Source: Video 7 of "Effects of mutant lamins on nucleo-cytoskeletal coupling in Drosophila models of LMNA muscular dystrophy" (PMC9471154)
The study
The authors express mutant lamins, or RNAi against LINC complex components, in Drosophila larval body wall muscles. They pull on the cytoskeleton near a nucleus with a fine glass needle (microharpoon) to test nuclear deformability and force transmission to the nucleus.

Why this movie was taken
It shows the assay in a dissected third-instar muscle fillet with muscle RNAi against Msp300, a KASH-domain protein of the LINC complex; luciferase RNAi is the control. Single grey panel: Hoechst 33342 labels DNA, so nuclei are bright. The needle is inserted about 10-15 µm from the edge of a nucleus and pulled 30 µm at 2 µm/s, along the fibre's long axis and away from the nucleus. 20× objective with 1.6× Optivar; the legend states one image every 5 s; 13 frames. No clock or scale bar.

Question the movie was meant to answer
When the nearby cytoskeleton is pulled in Msp300-depleted muscle, what happens to the position and shape of the nucleus?

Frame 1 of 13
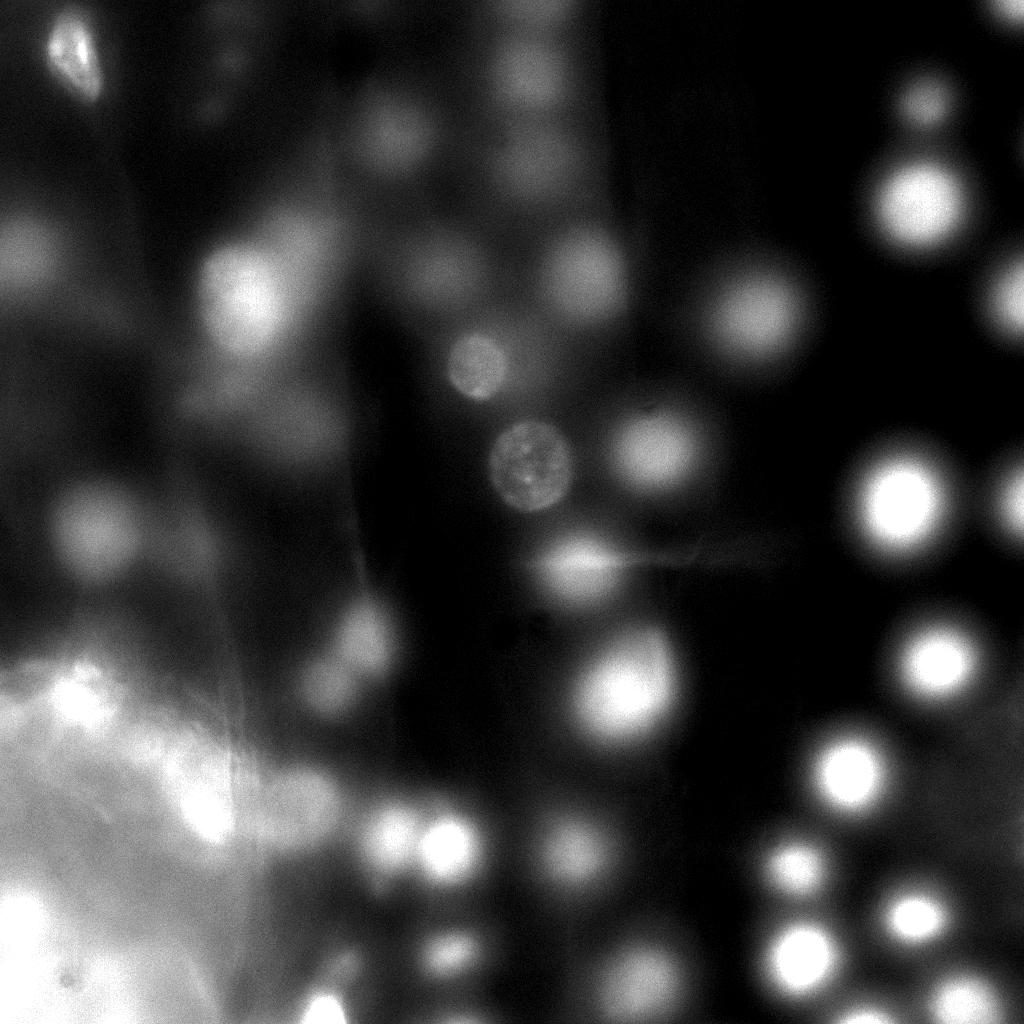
Larval body wall muscles are single multinucleate fibres, with polyploid nuclei lying near the surface above the packed myofibrils. Each nucleus is normally held in place by LINC complexes. In these, SUN proteins such as Klaroid span the inner nuclear membrane and contact the lamina, while KASH proteins such as Msp300 cross the outer membrane and reach the cytoskeleton, including actin, microtubules and the Z-discs. A pull on the cytoplasm should therefore travel through this chain to the lamina and chromatin, moving and stretching the nucleus. Here Msp300 has been targeted by RNAi, so the pull will test how much force still arrives through other KASH proteins, such as Klarsicht, or through simple drag of the surrounding cytoplasm.

At this point the muscle appears to be at rest. Two neighbouring nuclei lie in the focal plane, and Hoechst resolves compact bright spots, probably heterochromatin, in the larger one. Both have smooth, nearly round outlines, slightly longer along the fibre, with no pointed end that would indicate directed tension. A thin, faint streak crosses the muscle about 10 µm from the edge of the larger nucleus. This is probably the needle, already in place at the intended distance, so the larger nucleus is the likely target and the smaller one, farther off, a second reporter. The blurred nuclei around them lie at other depths, perhaps in other muscles or cell types, and cannot report shape reliably.

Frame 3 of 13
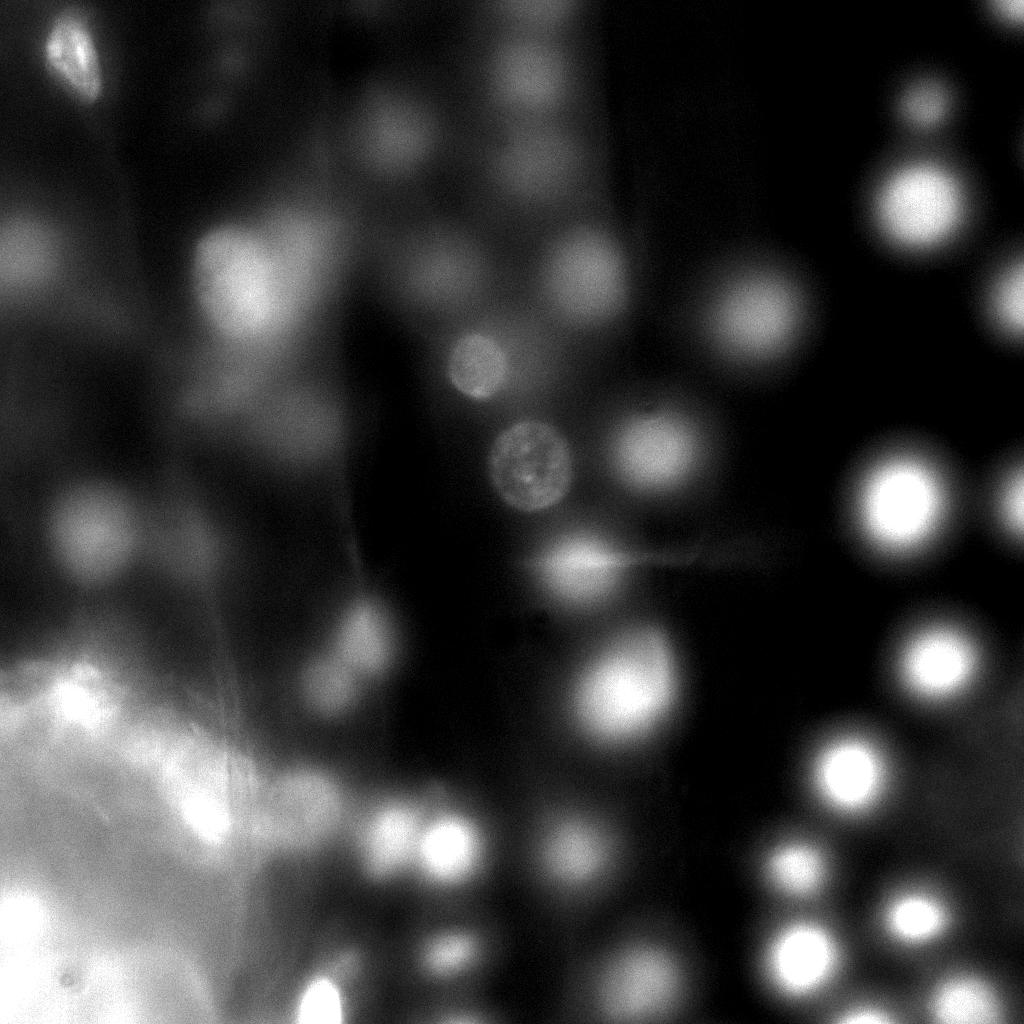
The two sharply focused muscle nuclei are still at mechanical rest: neither has moved, and both keep their smooth, nearly round outlines. In the larger one, the bright DNA foci hold the same arrangement, so there is no sign of internal strain in the chromatin. The needle streak beside them has not moved either, so the pull has not yet begun and no stretching load is reaching these nuclei visibly. Their stillness cannot yet be credited to loss of Msp300, since uncoupled nuclei and unloaded ones would look the same. It does show that simply having the needle in the cytoplasm is not pulling on them.

The only clear movement is in blurred tissue beside this muscle, where a bright nucleus and nearby strands shift progressively. The in-focus pair and most neighbouring nuclei do not follow, so this is not drift of the whole preparation, and with the needle still it is not force passing through the muscle cytoskeleton. It is probably loosely attached tissue settling in the dissected fillet.

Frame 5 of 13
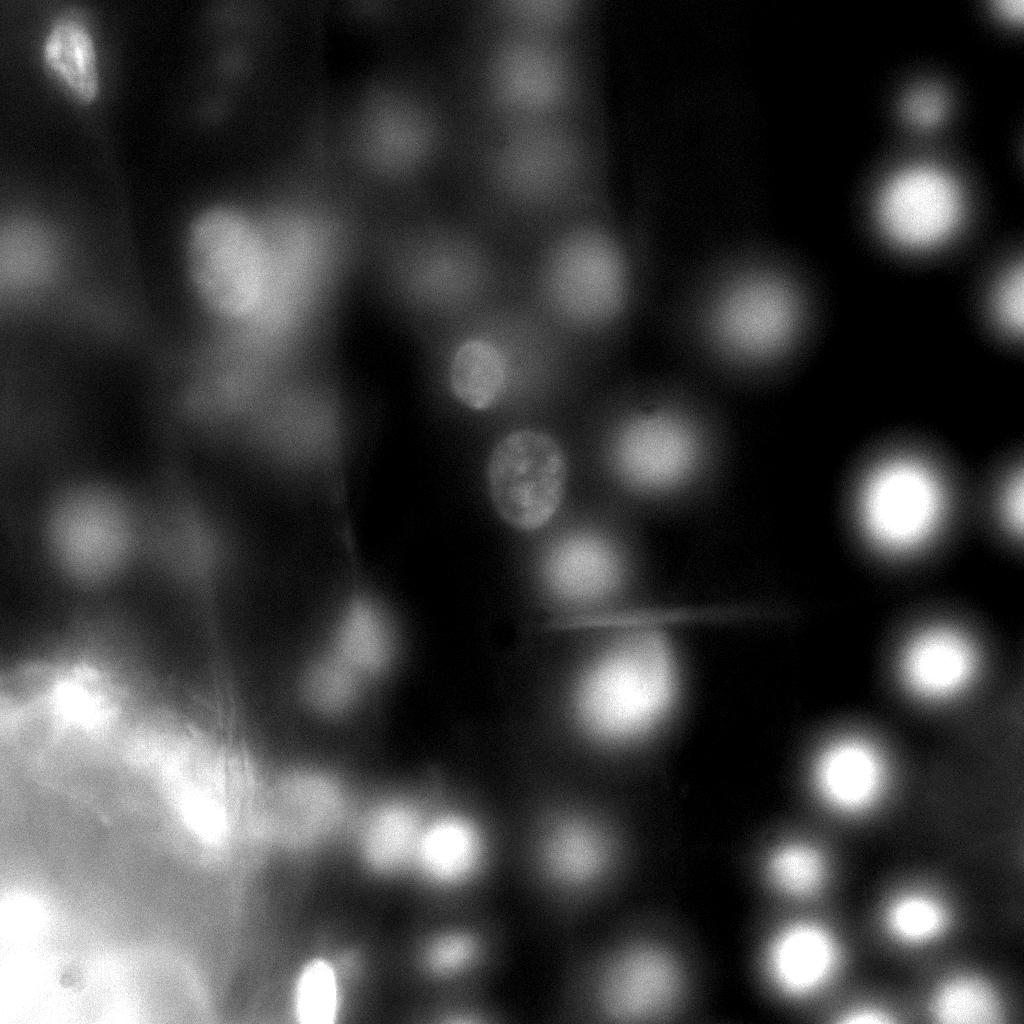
The pull has now begun, and force is reaching the nuclei despite the Msp300 RNAi. The needle streak barely advances at first and then sweeps along the fibre away from the pair. Both sharp nuclei follow and lengthen by roughly a tenth along that axis while narrowing slightly. In each, the leading edge moves about twice as far as the trailing edge, so the nucleus is stretched as well as carried. The bright DNA foci of the larger nucleus are carried the same way, nearly as far as its leading edge, so the displacement reaches the interior and not only the envelope. Their spacing does not clearly widen, and the focus nearer the needle is smeared, so how the strain is shared within the chromatin cannot be read yet.

The larger nucleus travels about 2.5 µm, a little over a fifth of the needle's distance, and the farther one less, as expected if strain fades through a compliant cytoplasm. Residual Msp300, Klarsicht or cytoplasmic drag could carry this load; this fibre alone cannot show whether coupling is weakened.

The blurred nuclei beneath the streak stay put, so they lie in another layer.

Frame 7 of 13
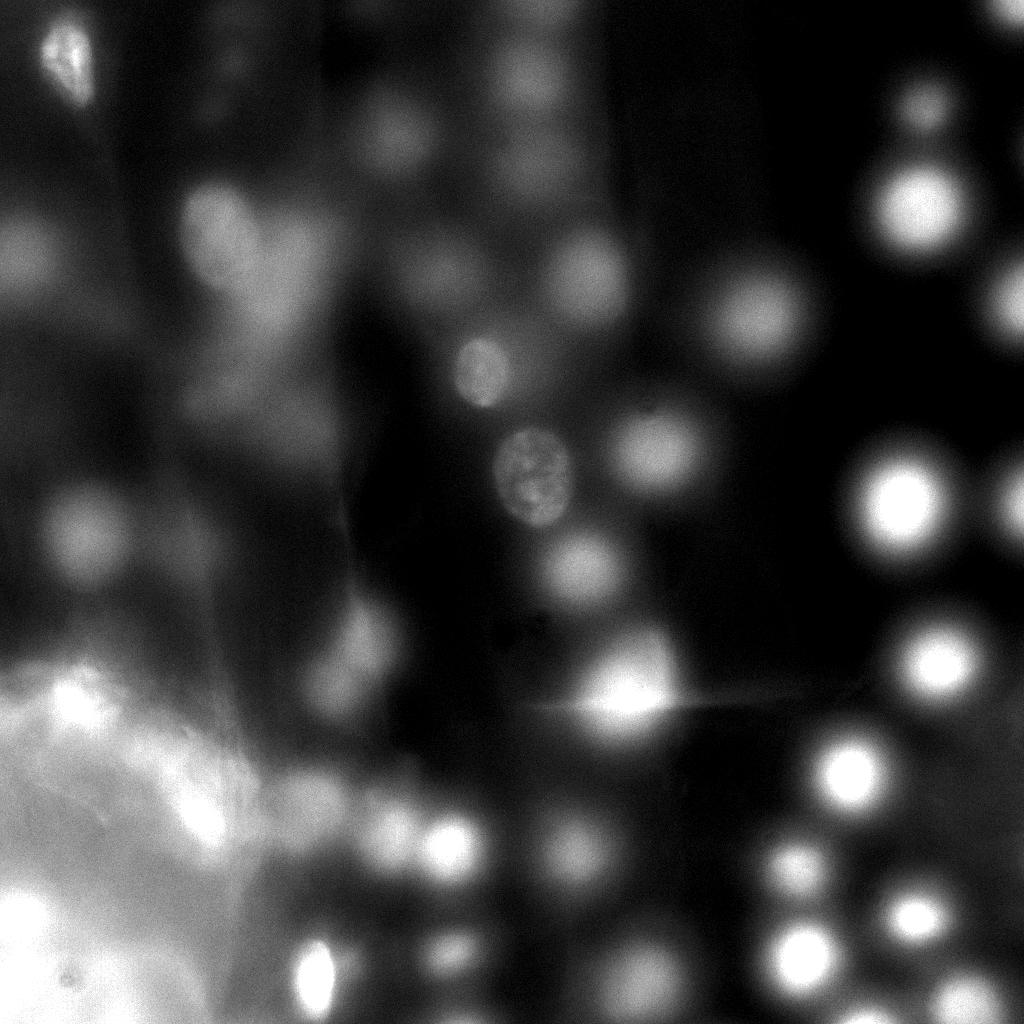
The needle's further travel no longer carries the nuclei along. The streak moves away in two nearly equal steps, about 18 µm in all, as expected of a constant-speed pull. The two sharp nuclei make no further advance: they hold position along the fibre at first, then ease back by less than half a micrometre. Both also shift about 1 µm or more sideways together while the blurred nuclei next to them stay still, so this is local to their muscle.

Both nuclei nevertheless stay displaced and oval, the larger shortening only slightly. Its two brightest DNA foci now stand nearly a tenth farther apart along the pull than at rest, similar to the stretch of the whole nucleus, so strain does seem to reach the chromatin.

The coupling between needle and nuclei has therefore probably yielded in part without letting go, since a complete release should have let the nuclei spring back. Loss of Msp300 could make attachments near the nuclei give early, but the needle may simply be cutting through cytoplasm. That both nuclei stall together hints at yielding in the cytoplasm they share. The loose tissue alongside keeps moving opposite to the pull, so it is not being dragged by this fibre.

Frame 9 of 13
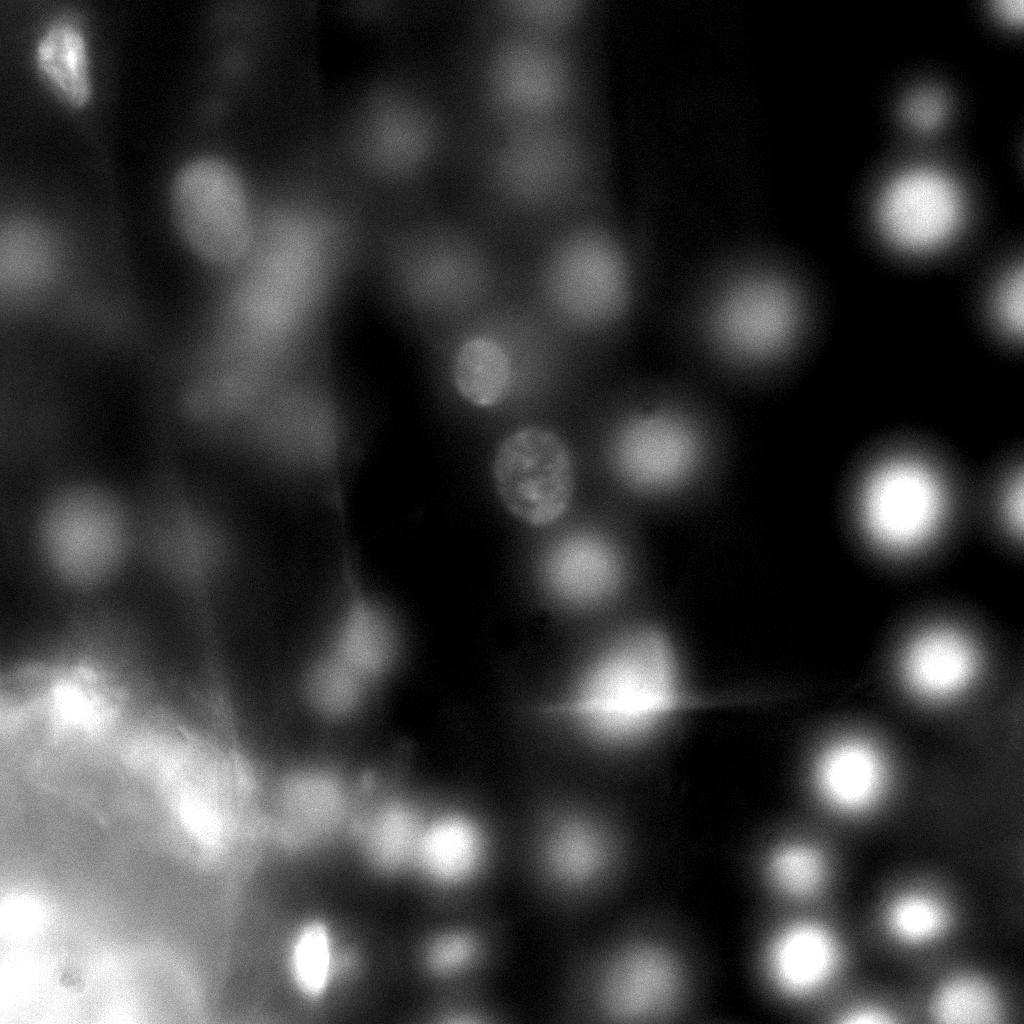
The pull has ended, and the two sharp nuclei are holding the position and shape it left them in. The needle streak has all but stopped, which fits a 30 µm pull at 2 µm/s finishing in about 15 s, or three imaging intervals. With the needle parked, both nuclei stay displaced along the fibre, the larger by about 2 µm, and the larger remains oval. Its DNA foci keep their widened spacing, and any backward creep is about as small as the measurement error.

A purely elastic attachment that had broken completely should have let the nuclei spring back. The lack of recoil leaves two readings: the nuclei may still be held under tension by cytoplasm deformed around the parked needle, or the cytoplasm may have yielded and set in its new arrangement. Neither reading isolates the effect of Msp300 loss.

The loose tissue beside the muscle keeps moving at a similar pace, so the needle's stroke does not drive it directly.

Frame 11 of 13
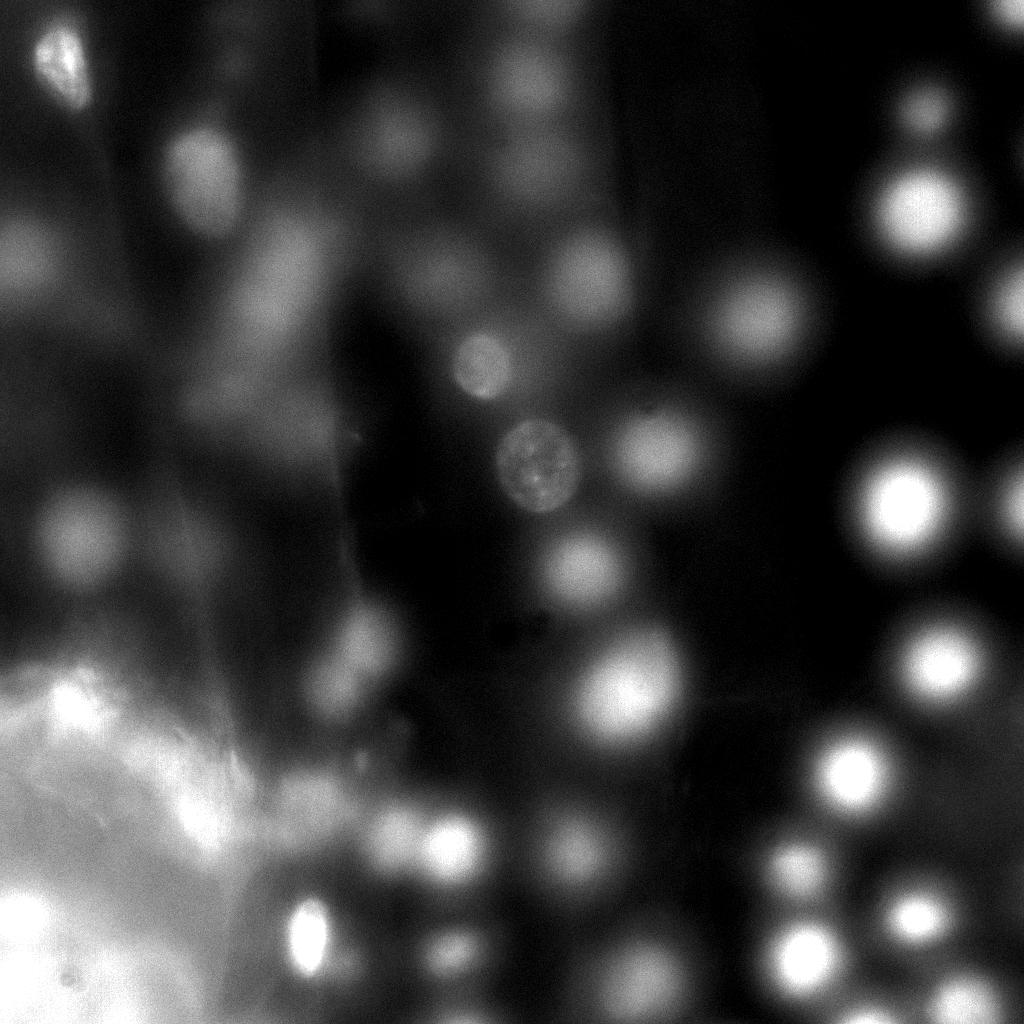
The needle has let go, and the two muscle nuclei recoil, so they were held under tension until this moment. They stay put while the streak remains, through frame 10. By frame 11 the streak has all but vanished, most simply because the needle was lifted out, and both nuclei have moved back against the pull, to their starting position along the fibre. In each, the leading edge retreats farther than the trailing edge. The larger nucleus shortens and widens to about its resting outline, and its DNA foci draw back to their resting spacing. Their sharper look may partly be a small focus change.

Essentially all of this recoil fits within one 5 s interval, pointing to elastic storage in the cytoplasm, the nuclei or both. The slight ovalness that remains is no greater than before the pull, so no lasting strain is apparent. Both nuclei do keep a sideways offset from where they started. Some mechanical connection therefore survived both the Msp300 RNAi and the stall during the stroke, through residual Msp300, other linkers or the surrounding cytoplasm. The loose tissue alongside drifts on at an unchanged pace.

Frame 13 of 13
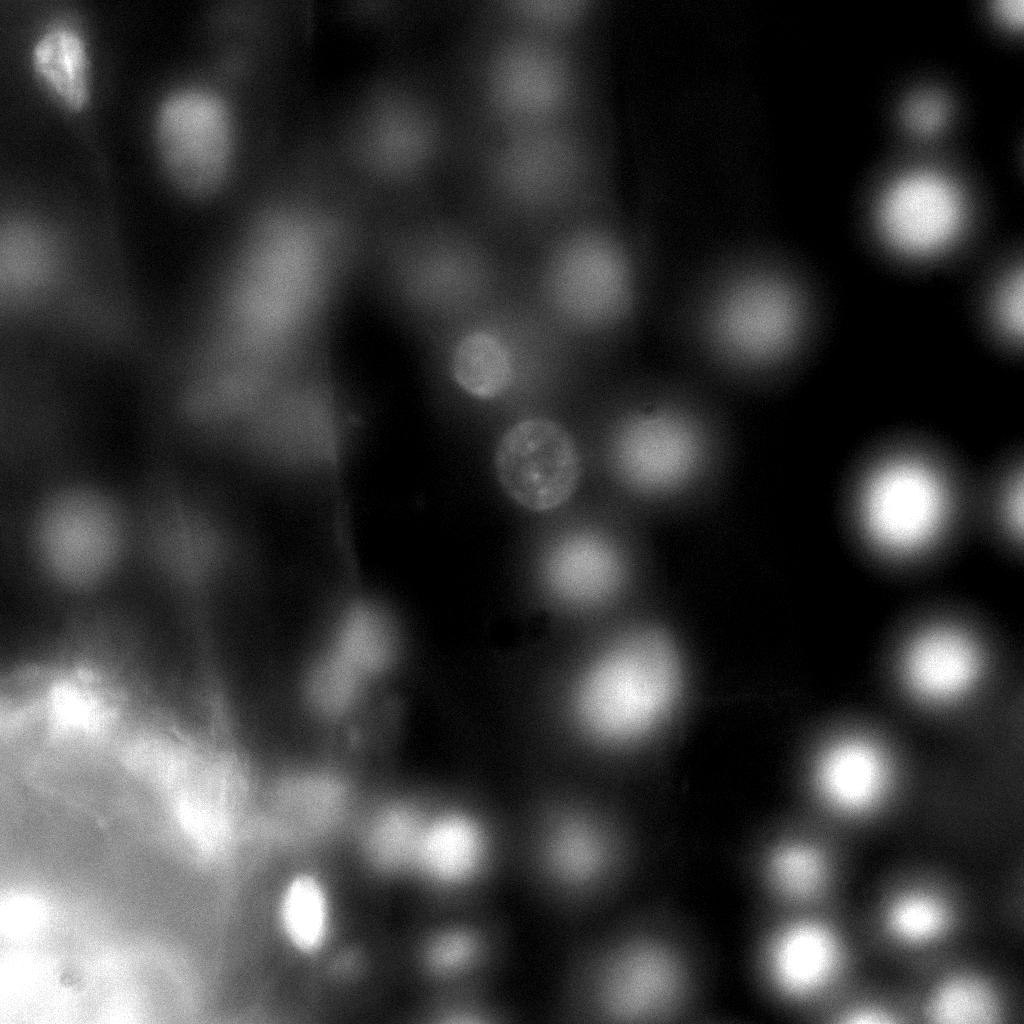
The two muscle nuclei have finished recoiling and are settling at rest. Over these last 10 s they creep back by only about 0.3 µm, close to the measurement error. The larger nucleus is as nearly round as it was before the pull, with its DNA foci at their resting spacing, so its slight ovalness is probably its natural shape. The recovery therefore came in the fast elastic step at release, and any slower viscous relaxation is too small to see here.

The nuclei have not returned to exactly the same place, however. Both remain displaced sideways, the larger by about 1.5 µm and the smaller by about 1 µm, although the blurred nuclei next to them have not moved. Their part of the muscle may have shifted, or their lateral support been rearranged.

Overall, pulling on this Msp300-depleted muscle displaced and stretched the nuclei, and release reversed both along the fibre. Force can thus still reach nuclei and chromatin, through residual Msp300, other linkers or cytoplasmic drag. This fibre alone cannot show whether less force arrives than normal.

The loose tissue alongside moves on steadily even with the needle apparently withdrawn, which supports a drift independent of the pull.

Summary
In larval body wall muscle, LINC complexes link the lamina through SUN and KASH proteins to the cytoskeleton, so a pull on the cytoplasm can move and stretch nuclei. Here the KASH protein Msp300 was targeted by RNAi.

At 0-10 s (frames 1-3) two in-focus nuclei rested, with the needle streak already in place about 10 µm from the larger one. By 20 s (frame 5) the pull had begun: both nuclei followed and lengthened along the fibre, and the DNA foci of the larger one were carried with it. By 30 s (frame 7) the needle had nearly finished its stroke, but the nuclei had stopped advancing, so extra needle travel no longer reached them. They stayed displaced and oval, with the DNA foci of the larger one slightly farther apart than at rest, through about 45 s (frame 10). By 50 s (frame 11) the streak had nearly vanished and both nuclei recoiled, so they had been held under load. At 60 s (frame 13) shape and position along the fibre match frame 1, but both nuclei sit 1-1.5 µm to one side.

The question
Largely answered for this fibre. The nuclei move toward the needle and elongate along the pull. The larger lengthens by roughly 10%, narrows slightly, and its centre moves at most about 2.5 µm, a tenth of the needle's full stroke. Further pulling adds nothing, and release restores shape and position along the fibre. Force therefore reaches nuclei after Msp300 RNAi, but the response is small and reversible.

In the luciferase RNAi movie, a nucleus starting about as far from the needle moves roughly three times as far (8-9 µm), follows for most of the stroke, and recovers only part of that distance. It lengthens by a similar 8-9%. This fits weaker transmission of displacement after Msp300 loss. But in the Klaroid-depleted movie the nucleus moves even farther than in the control, so displacement does not simply fall with LINC loss. With one fibre each, variation in needle grip or depth could explain the differences. The movie also cannot separate residual Msp300, other linkers and cytoplasmic drag, or show how complete the knockdown was.

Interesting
1. The nuclei stall while the needle keeps moving, yet recoil at release. In the luciferase movie the nucleus advances for most of the stroke. The cytoplasm here may yield near the needle above a load limit while tension persists around the nuclei; Msp300 loss could lower that limit. The stall and recoil are clear; the cause is uncertain. Test: track labelled Z-discs, microtubules and mitochondria at faster frame rates, varying pull speed, in control and Msp300 RNAi.

2. The farther, smaller nucleus moves less but seems to stretch by nearly as large a fraction as the nearer one. Strain may spread over a long range, or small nuclei may be softer. Confidence is low, since the differences are close to the measurement error. Test: measure strain against distance and nuclear size in many fibres, and repeat after microtubule depolymerisation.

3. Both nuclei end displaced sideways, although their position along the fibre recovers. The shift comes mainly during the stroke, with a further step in the larger nucleus at release, while adjacent blurred nuclei stay still, so slow tissue drift is an unlikely cause. A sideways shift also follows release in the luciferase movie, there largely shared with neighbouring nuclei, so it need not reflect Msp300 loss. Confidence is high for the shift and low for the cause. Test: track fiducials in the same fibre, with needle-insertion-only controls.

